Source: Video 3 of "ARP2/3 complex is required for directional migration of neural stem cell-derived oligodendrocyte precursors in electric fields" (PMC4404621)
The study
The authors derive neural stem cells from the brains of mouse embryos, differentiate them into oligodendrocyte precursor cells grown as spheres (oligospheres), and film cells migrating out of the spheres with or without an applied direct-current electric field. They compare wild-type cells with cells in which ARPC2, a component of the actin-nucleating ARP2/3 complex, is deleted (floxed allele, nestin-Cre).

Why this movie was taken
It is the no-field recording of the ARPC2−/− cells. The oligosphere was seeded 10 to 18 h earlier in a glass chamber coated with poly-DL-ornithine and laminin. The view is a single greyscale transmitted-light panel (it looks like phase contrast; the paper does not say), with no fluorescent marker. The stated protocol is one image every 5 min for 2 h at 37°C; the file has 24 frames. No clock, scale bar or label is visible in the frames supplied.

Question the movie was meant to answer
With no electric field, how do ARPC2−/− cells around the oligosphere move, and in which directions, over about 2 h?

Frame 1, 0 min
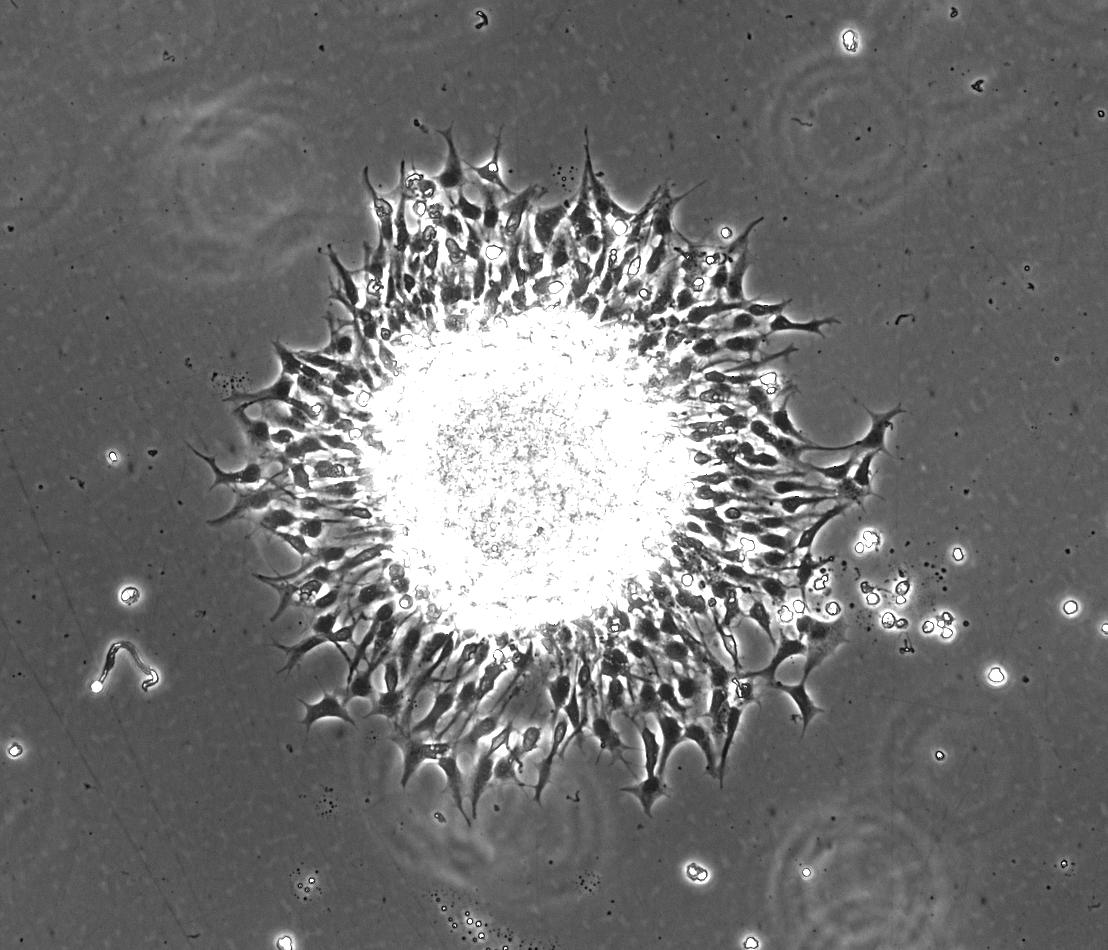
An oligosphere, a dense aggregate of oligodendrocyte precursors derived from neural stem cells, is shedding cells onto laminin. The core is too thick for transmitted light to resolve its cells, but those that have left it flatten enough to show dark bodies and processes. Precursors normally crawl by pushing out an actin-rich leading edge, gripping laminin through integrins and pulling the cell body forward with myosin. The ARP2/3 complex nucleates the branched actin that drives broad lamellipodia. Without ARPC2, cells must rely on other actin assembly, probably formin-driven bundles; ARP2/3-deficient fibroblasts, for example, advance with spiky, filopodia-like protrusions.

With no field applied, the movie tests how these cells move and whether they have any preferred direction of their own.

After 10 to 18 h, the cells have already built a closely packed corona around the whole sphere, so losing ARPC2 has not prevented emigration. Most are elongated along radii, which suggests outward polarity, perhaps set by crowding behind and free laminin ahead. The rim cells end in tapered spikes with concave edges between them, and few show a broad fan, consistent with missing branched actin, although precursors are naturally slender and there is no wild-type here for comparison. The corona has no strong one-sided bias. One still frame cannot show whether cells are advancing.

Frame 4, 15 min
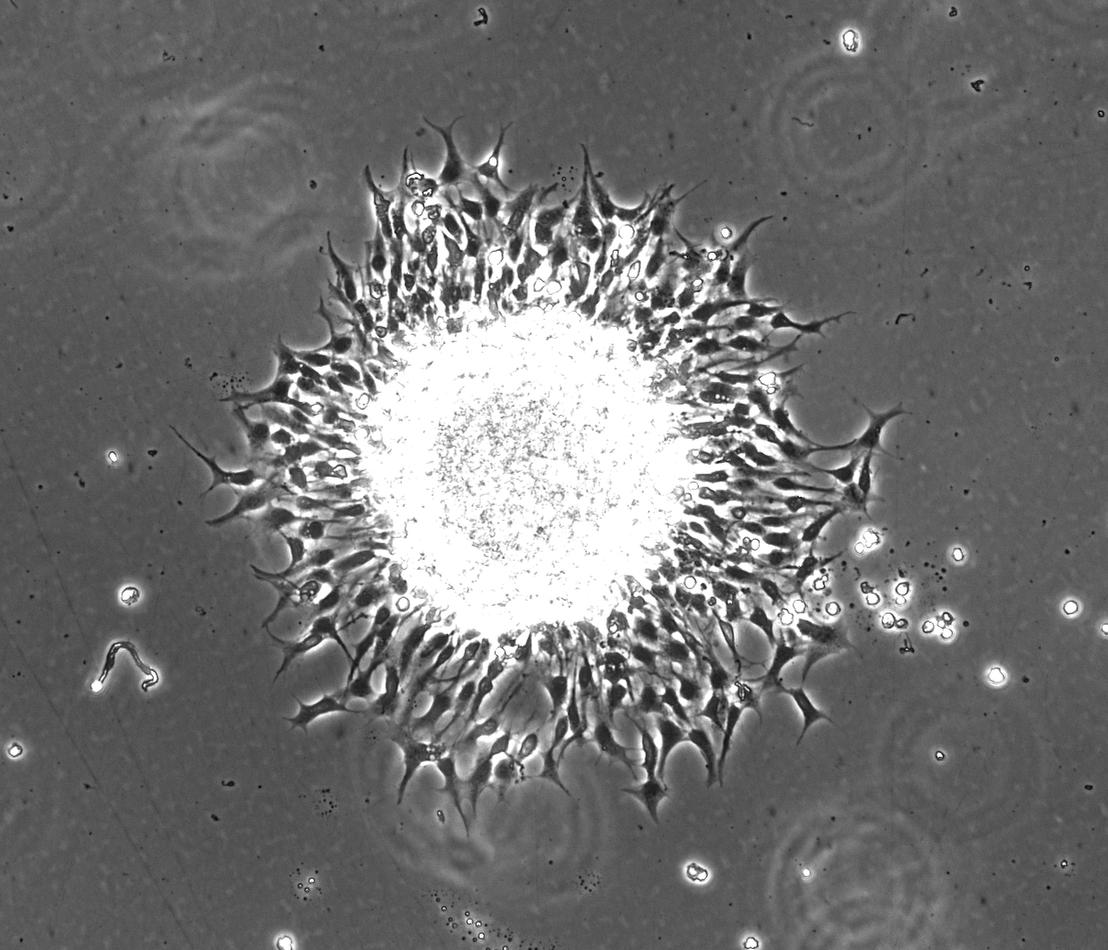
The ARPC2−/− cells are actively probing the laminin: over 15 min their processes remodel while most cell bodies barely shift. A rim cell on one flank lengthens its thin outward process steadily by about half a cell-body length, while its nucleus moves by less than its own width. On the adjacent arc another stretches outward, and at the opposite rim a pointed process also lengthens. One cell at the rim splits its tip into two prongs, and a nearby long spike shortens, so protrusion and retraction run side by side.

Extending first and moving the body later fits ordinary mesenchymal crawling, in which new adhesions must hold before myosin can pull the nucleus forward. The growing tips remain narrow, so formin- or Ena/VASP-assembled bundles, supported by microtubules, probably drive them; transmitted light cannot distinguish these.

Extension occurs on several sides, so outward polarity looks local to each cell. Net migration is not yet clear.

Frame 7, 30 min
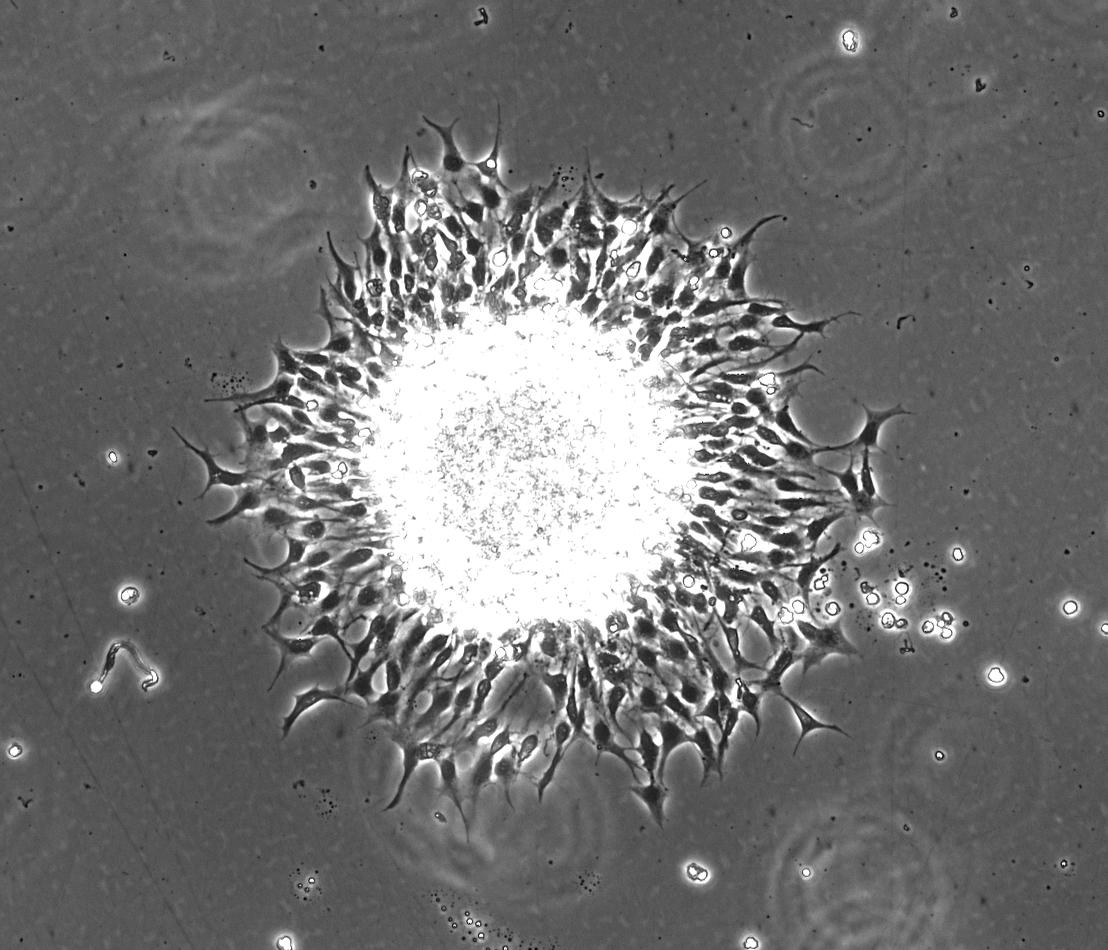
The ARPC2−/− precursors keep extending processes outward, and a few now move their bodies, so some of this probing is becoming migration. The outermost left-flank cell supplies the second half of its cycle: the tip of the process it lengthened earlier holds its place while the nucleus slides forward by about a third of a body length. On the lower right flank, a rim cell extends two long, tapered prongs while its body shifts outward by less than its own length, drawing out a thin tail toward the corona. New front adhesions probably hold while myosin tension advances the body and the rear lags. At the top of the rim, another cell grows and swings a very thin process while its body stays put.

Protrusion remains reversible. The prominent spike near the top thins and draws back slightly, and a lower-left cell replaces its forked tip with one longer process pointing in a new direction. Probably, processes without firm adhesion are withdrawn or redirected.

Other cells on the left and right flanks extend outward too, so direction still follows each cell's place around the sphere. The corona has barely widened.

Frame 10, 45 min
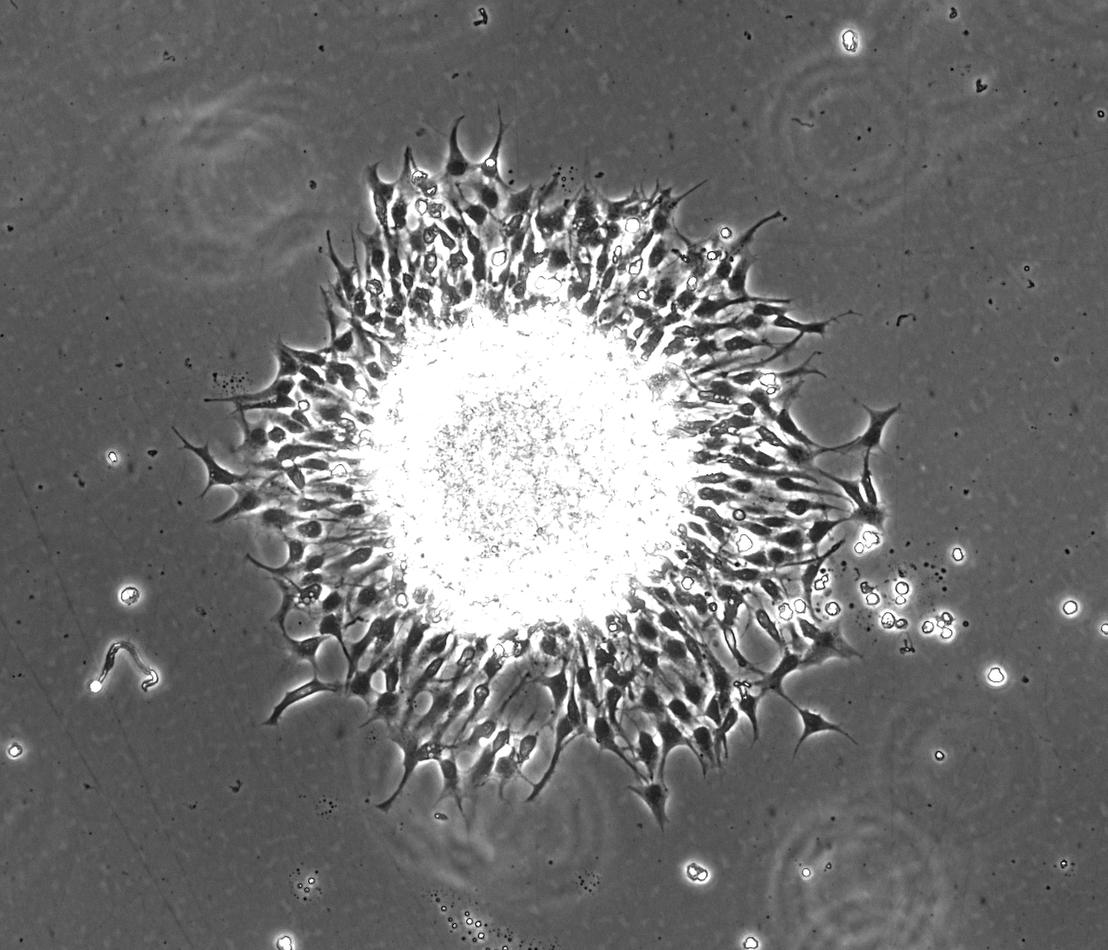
The ARPC2−/− precursors are now mostly sorting their protrusions, keeping some and withdrawing others, and few bodies gain ground. At the top of the rim, a cell with two diverging prongs resolves them into one curved horn by 45 min, while its body hardly advances. Competing fronts probably share actin, membrane and myosin tension, so the better-anchored one wins. The thin spike further along the top arc has now largely withdrawn, and the outermost cell on the right flank shortens its outward prong.

A lower-left cell shows that redirecting a front is not yet progress: its long process swings to a new bearing, but its nucleus shifts only slightly and sideways, no farther from the sphere, and its rear stays joined to the corona. By 40 min a spike on its shoulder meets a thin process from the cell just above, and the pair are still bridged at 45 min. Transmitted light cannot tell adhesion from overlap, but the bridge may be a second restraint on this cell.

Retraction and extension occur on several sides and the corona's edge is nearly unchanged, so there is still no common direction.

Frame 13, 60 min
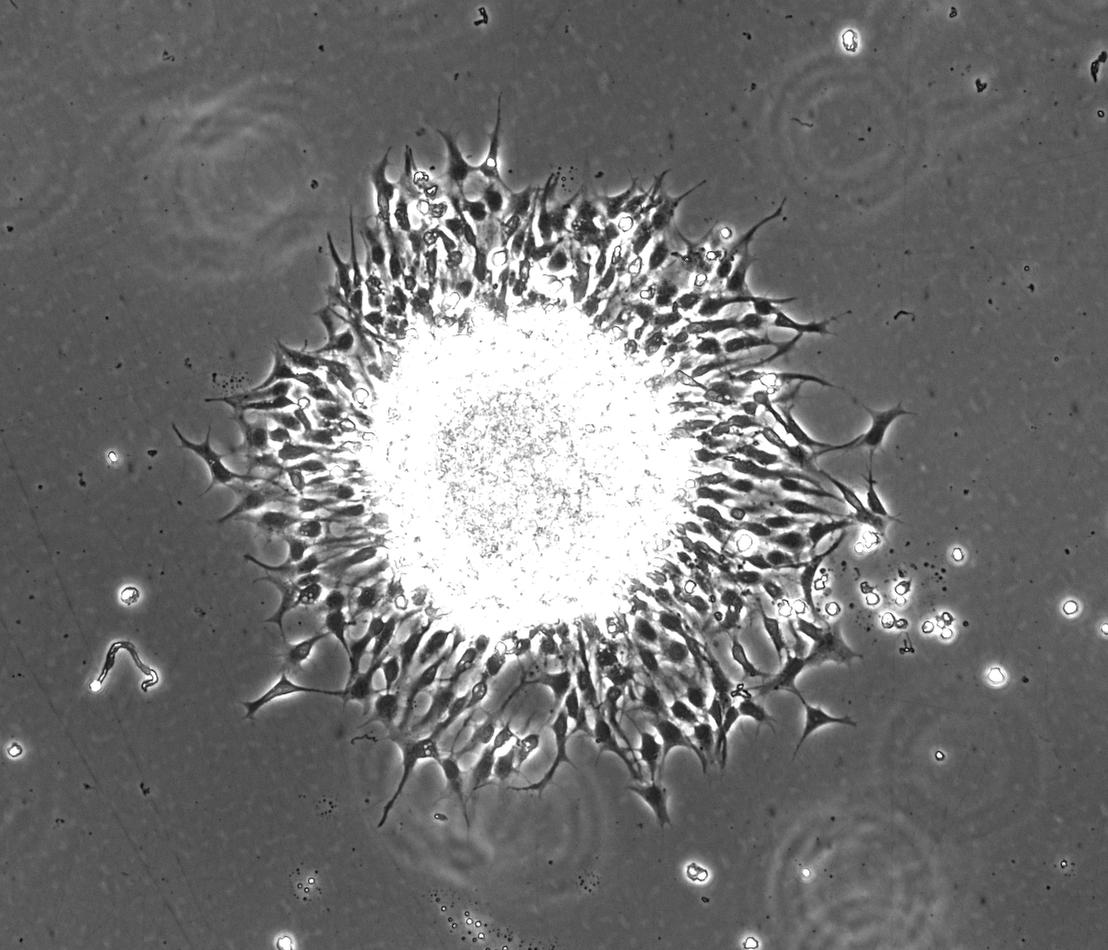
The lower-left ARPC2−/− precursor now turns its reach into a pull and gains ground. Its nucleus moves outward by about half a body length, most of it between 50 and 55 min, its tail to the corona stretches long and thin, and its front branches into short prongs. New front adhesions probably bear enough myosin tension to move the nucleus while the rear stays stuck. The cell also draws out a pointed shoulder toward the neighbour it was bridged to, so that contact probably resists the pull as well; the neighbour's body meanwhile becomes rounder and brighter-edged.

Elsewhere, direction is still being renegotiated. At the top, the curved horn shortens and swings sideways while the neighbouring spike lengthens, so the "winning" protrusion in my 45-min note was only a temporary front. The outermost right-flank cell re-extends the prong it had shortened, and a cell just below it narrows its blunt end into an outward spike. A process along the bottom rim instead bends sideways.

Extensions on opposite flanks still point mainly away from the sphere, with no shared direction. Most bodies barely move, so protrusion turnover continues to outpace migration.

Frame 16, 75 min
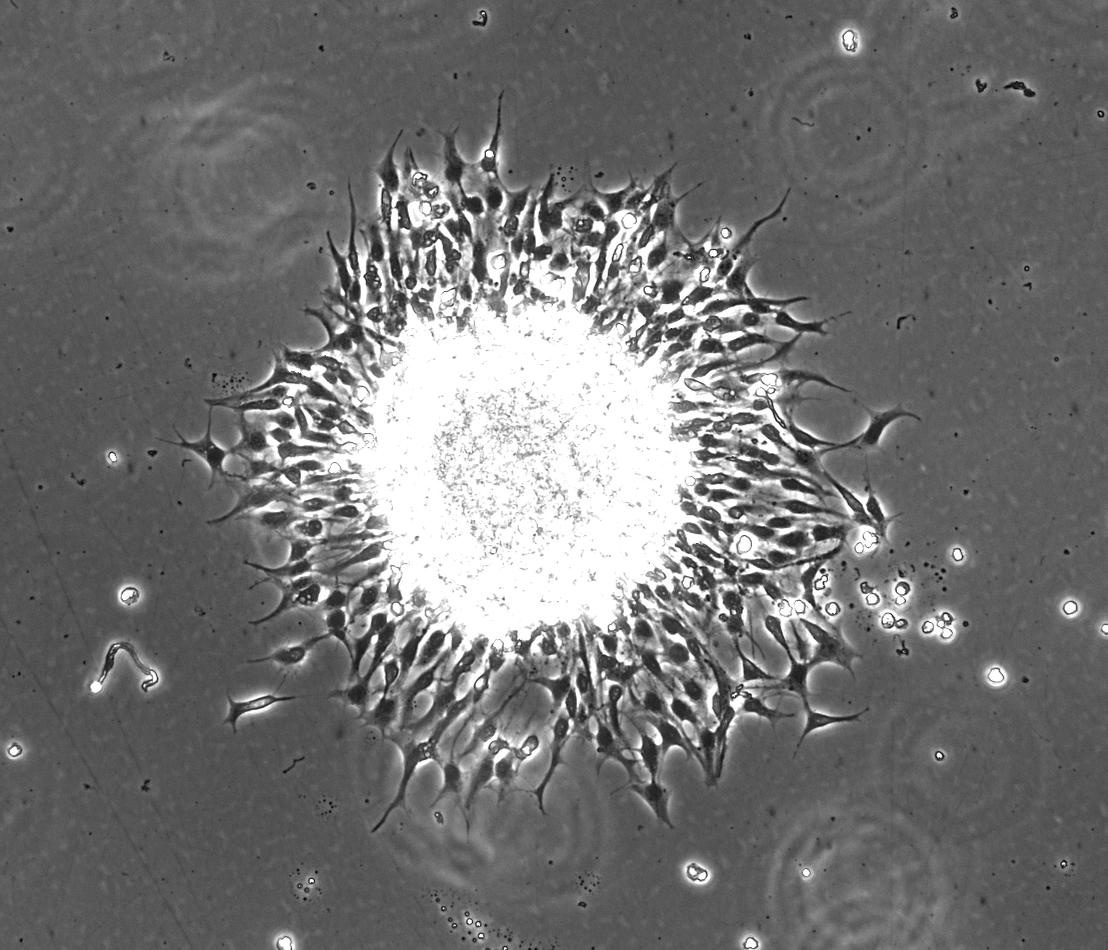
The ARPC2−/− precursors can complete the crawling cycle: the lower-left rim cell now lets go of the corona. Its nucleus moves outward by more than half a body length while the tail thins and becomes beaded. By 75 min the tail has come free and shortened, leaving a compact, brighter-edged spindle with a forked front. Its bridge to the neighbour above thins over the same minutes to one fine beaded strand, the last visible link. Myosin tension against the better-anchored front probably broke or peeled the rear attachment, so the step that seemed to slow this cell does not need ARP2/3. The neighbour also shifts slightly outward and grows a new leading process.

Elsewhere, cells mainly reorient. The outermost left-flank cell splits its front into diverging prongs, one reaching sideways to a neighbouring process; spikes along the upper-left arc lengthen, and the bottom-rim process that had bent sideways swings back outward. The lower-right rim cell lengthens its prong with little body movement. These extensions still point outward on several sides, and full detachment is the exception.

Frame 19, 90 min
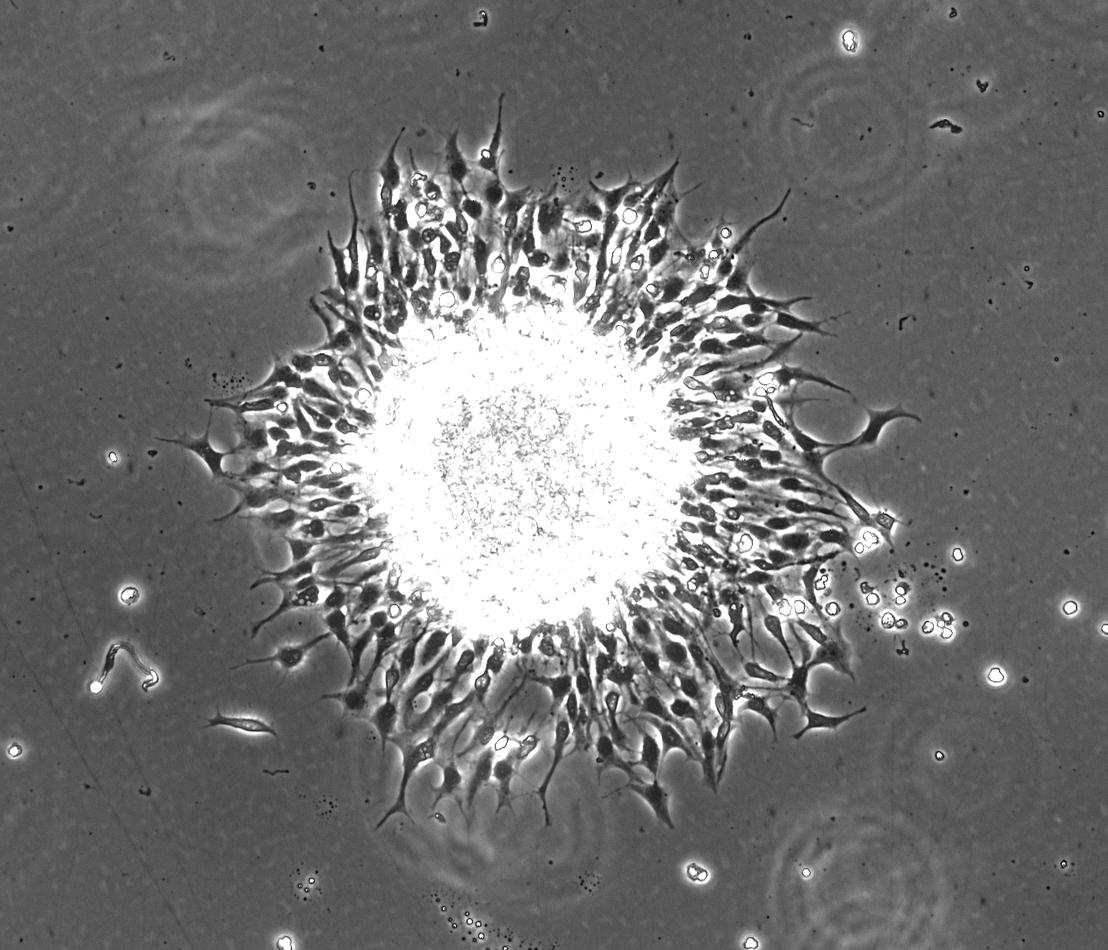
The freed ARPC2−/− precursor repolarises on its own. By 80 min the last strand from its neighbour no longer reaches it, and it has pulled in the rest of its tail and its forked front and is short and compact. By 85 min it has stretched back into a slender spindle with a rotated axis. Its body gains well under one cell length, so release probably let myosin contract the cell before a new front formed. Both shape changes fit within 5 to 10 min and neither needs ARP2/3. The body still moves outward, but the long axis, close to the sphere's radius at 75 min, now lies about midway between the radius and the circumference. Free of its attachments, the cell is turning, though one cell cannot show a bias.

Its attached neighbour lengthens its leading process while its body stays put. The outermost left-flank cell keeps its outward prong as its second outward prong withdraws. On the lower right flank, a cell loses its sideways spike and draws into a small, bright-edged body, perhaps weakening its adhesion. The rest of the corona's edge barely advances.

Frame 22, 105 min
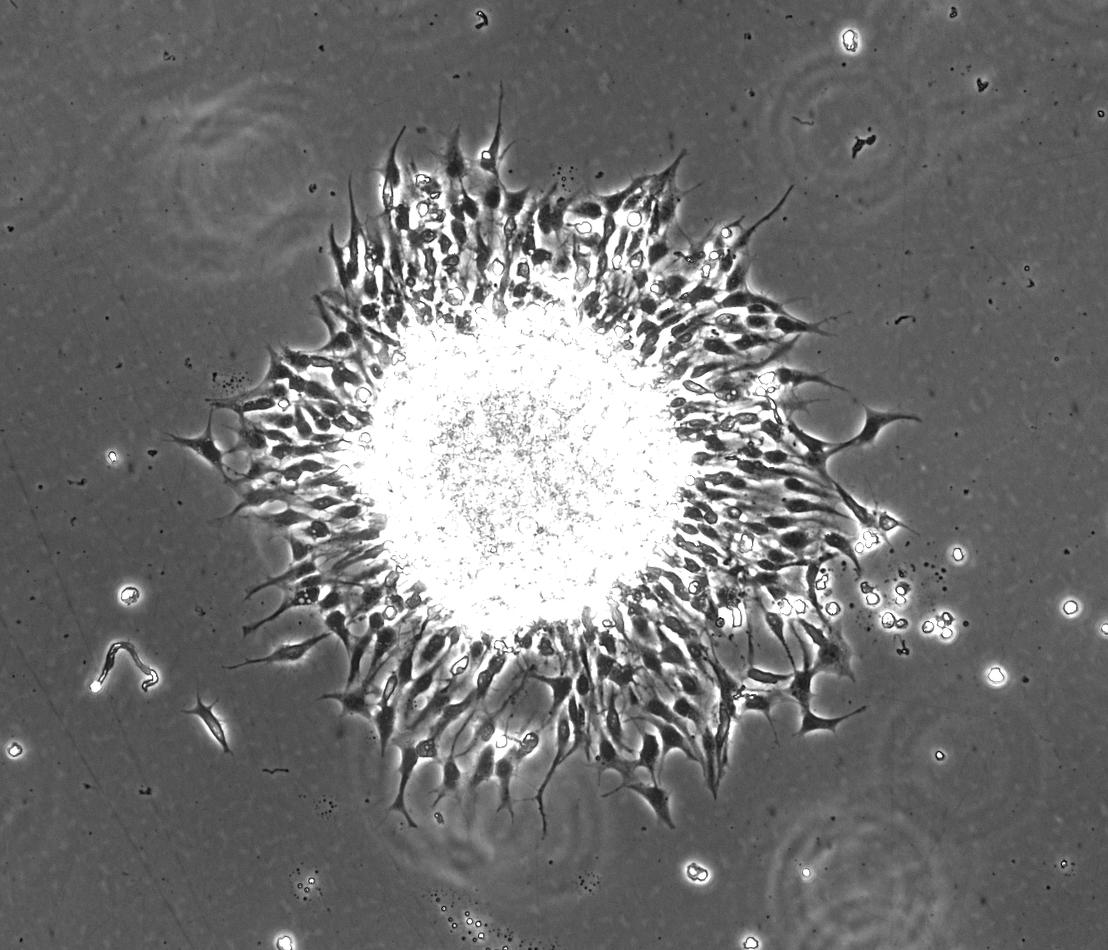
The free ARPC2−/− precursor goes through a second contract-and-re-extend cycle and completes the turn it began after release. Its spindle blunts by 95 min, draws into a compact, several-pointed body by 100 min, and by 105 min stretches out again roughly along the sphere's circumference, with a short spike on either side of its new tip. Its body shifts by about half a cell length, mostly outward, so the axis has turned before the path has. Probably, myosin contraction collapses one axis and several small protrusions then compete to set the next. Away from neighbours, the cell may lose a directional cue that crowding supplies.

Its attached neighbour elongates its rounded body and thickens its leading process without clear net movement. The outermost left-flank cell draws back its outward prong by 95 to 100 min and regrows it by 105 min, while the sideways link to its neighbour persists throughout. A top spike lengthens, and a bottom-rim process swings sideways. Protrusion stays lively, but the corona barely expands and shows no common direction.

